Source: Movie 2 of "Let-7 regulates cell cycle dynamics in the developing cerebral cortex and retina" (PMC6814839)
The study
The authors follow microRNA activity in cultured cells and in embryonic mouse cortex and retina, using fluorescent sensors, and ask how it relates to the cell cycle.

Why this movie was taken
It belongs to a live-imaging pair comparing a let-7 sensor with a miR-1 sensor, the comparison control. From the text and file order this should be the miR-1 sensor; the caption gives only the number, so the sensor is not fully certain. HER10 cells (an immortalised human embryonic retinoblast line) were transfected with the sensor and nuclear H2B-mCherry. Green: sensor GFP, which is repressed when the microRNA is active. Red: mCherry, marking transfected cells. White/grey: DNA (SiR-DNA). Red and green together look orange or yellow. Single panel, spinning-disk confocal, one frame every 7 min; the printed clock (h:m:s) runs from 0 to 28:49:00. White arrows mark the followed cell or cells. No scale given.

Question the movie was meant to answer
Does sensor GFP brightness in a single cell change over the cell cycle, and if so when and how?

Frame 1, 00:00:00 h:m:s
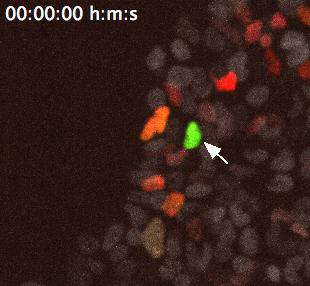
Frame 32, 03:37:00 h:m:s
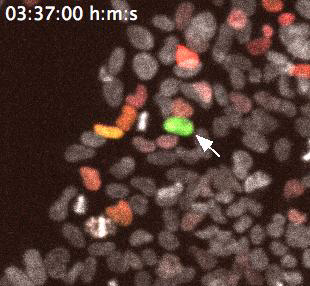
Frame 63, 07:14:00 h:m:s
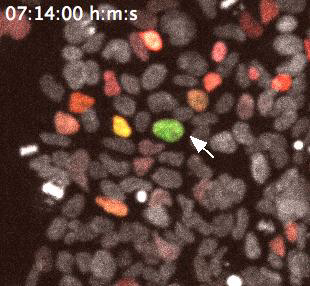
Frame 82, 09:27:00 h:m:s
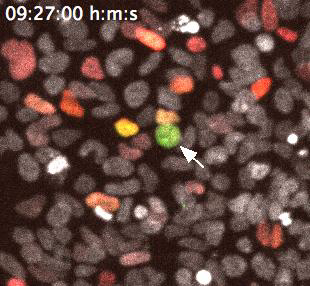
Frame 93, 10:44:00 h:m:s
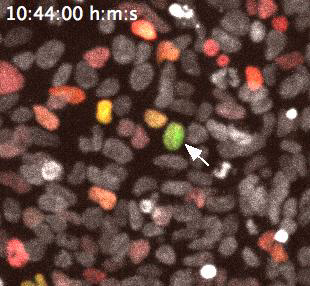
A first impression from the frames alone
A second, unarrowed lineage also ends up GFP-poor after division, and neither daughter clearly recovers. Frames: this cell can be followed on the contact sheets from the start with clear GFP beside mCherry. It enters mitosis near 14:49, and its sisters are apart by 15:38. Both daughters then look almost mCherry-only and remain so to 28:49, about 13 hours. The notes used it only for mitotic timing. Inference: the post-mitotic low is not peculiar to the arrowed cell. If this is the miR-1 control, part of the pattern read as microRNA activity may be independent of the target sites. The mother's GFP relative to mCherry may already drift down before mitosis.

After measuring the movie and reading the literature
Control sensor glow drops as cells enter mitosis
In the control-sensor movie both dividing cells that could be scored lost much of their nuclear green signal as they entered mitosis, as the paper already plots for one of them, and in the second family one daughter later partly regained it while the other barely did.

The first reader saw a second, unarrowed family in which green seemed to vanish at division and never return. Two limits come first: no target-free reporter, raw stack or plasmid label is available, so cause is untested; and the film's black level lies above weak GFP, so every fold loss is an upper bound.

The overlay is additive with constant offsets, so channels can be separated. The mother can be followed from the first frame to metaphase at frames 129-134, with two sisters apart at 136. Her GFP/mCherry ratio rises from 0.28 to 0.39, then falls to 0.24. The main loss comes at mitotic entry: summed GFP falls 60% between frames 125 and 127, before separation. The mCherry sum also dips 27% at frame 127, so shape or focus contributes. The arrowed cell loses GFP at the same stage, making 2 of 2 GFP-positive families scored. Each new daughter of the second family shows about a seventh of the mother's GFP and two thirds of her mCherry.

'Neither daughter recovers' is wrong for one of two. Both are nearly GFP-free for hours; then one rises from 4 to 22 units while the other stays below 10 on window means. One labelled neighbour keeps its GFP, though it falls from 0.90 to 0.53 late.

The paper states that this is the miR-1 control and already reports rapid GFP loss at chromosome condensation; Fig. 6B plots the long low in the arrowed family. That the low need not reflect let-7 is therefore their own control result. Their text attributes the fall to sharing between daughters. Timing in both families suggests instead dispersal of nuclear GFP at envelope breakdown, with sharing, turnover and slow resynthesis afterwards. This is inference, and some data resist it: dispersal should reverse after telophase, yet the second family shows no visible nuclear return, and the arrowed daughters fade faster than the reported mean half-life.

The let-7 movie differs: its mother's ratio falls from about 1.1 to 0.33 before mitosis, with some clipping, and both daughters recover to about 1.2. The arrowed miR-1 mother also halves her ratio, 4.0 to 2.1, before mitosis, against 'relatively steady', though a touching neighbour may add mCherry late.

What is left is unequal recovery in one fully tracked sister pair, with a sparsely sampled second pair that Fig. 6B may already show. Late expression in one sister only is described for transfected plasmids (PMC8776997). This is a small interpretive caution, essentially in the source paper.

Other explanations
1. Halving between daughters (the paper's text) as the whole cause, ~10%: the fall precedes separation in 2 of 2 families, and apparent GFP per daughter falls ~7-fold against ~1.5-fold for mCherry. Against rejecting it: the floor inflates the 7-fold. It surely contributes.
2. miRNA activity on this sensor, ~5%: the paper infers very low miR-1 activity in HER10, and the fall takes about 14 min. Not directly tested.
3. Focus, bleaching or display as the whole cause, ~15%: one neighbour with no division seen in the sampled frames stays at ratio 0.53-0.90 over f118-241, but it is one cell and itself falls from 0.90 to 0.53 after f220; mCherry dips at f127; the floor certainly exaggerates the low.
4. Tracking swap or neighbour light causing the apparent recovery, ~10%: the recovering sister rises while separate from its sister (f208-230) and the colour marks it at f238-240; early identities remain uncertain and another orange cell lies below it at f206-229.
5. Loss of active sensor plasmid at mitosis, ~20% as a contributor to slow recovery: untested.

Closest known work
Nearest: PMC6814839 (opened), the source paper, which reports the rapid miR-1-sensor GFP loss at chromosome condensation and plots the long low in one family. Left as new: one more family, the timing before sister separation in both, and sister recovery of unequal size in it.
PMC8776997 (opened): plasmid-coded RFP appears after mitosis, usually equally in sisters, but when late often in one sister only. It concerns first expression, not loss and recovery; it cites Wang et al. 2016 on asymmetric partitioning of transfected DNA (not opened; not found).
PMC2755469 (abstract only): Ran-GFP is nuclear in interphase and dispersed in mitosis.
PMC6027049 (abstract only): GFP-based miRNA reporter.

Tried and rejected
Other condensed bodies with mCherry in Movie 2 had essentially no GFP and cannot test the drop; they were not each confirmed as mitoses. One with GFP 17 at f226-232 is bright debris overlapping a labelled cell. The bright GFP-positive candidate at f47-69 did not divide. The raw green channel is dominated by the white DNA stain. Population ratios show no lasting film-wide GFP loss, but the median GFP does dip from 35.5 (f113) to 10.4 (f129), in a changing set of cells. My automatic sister labels swapped at about f239 and were corrected by eye. Whole-cell mass balance was abandoned because of the display floor.

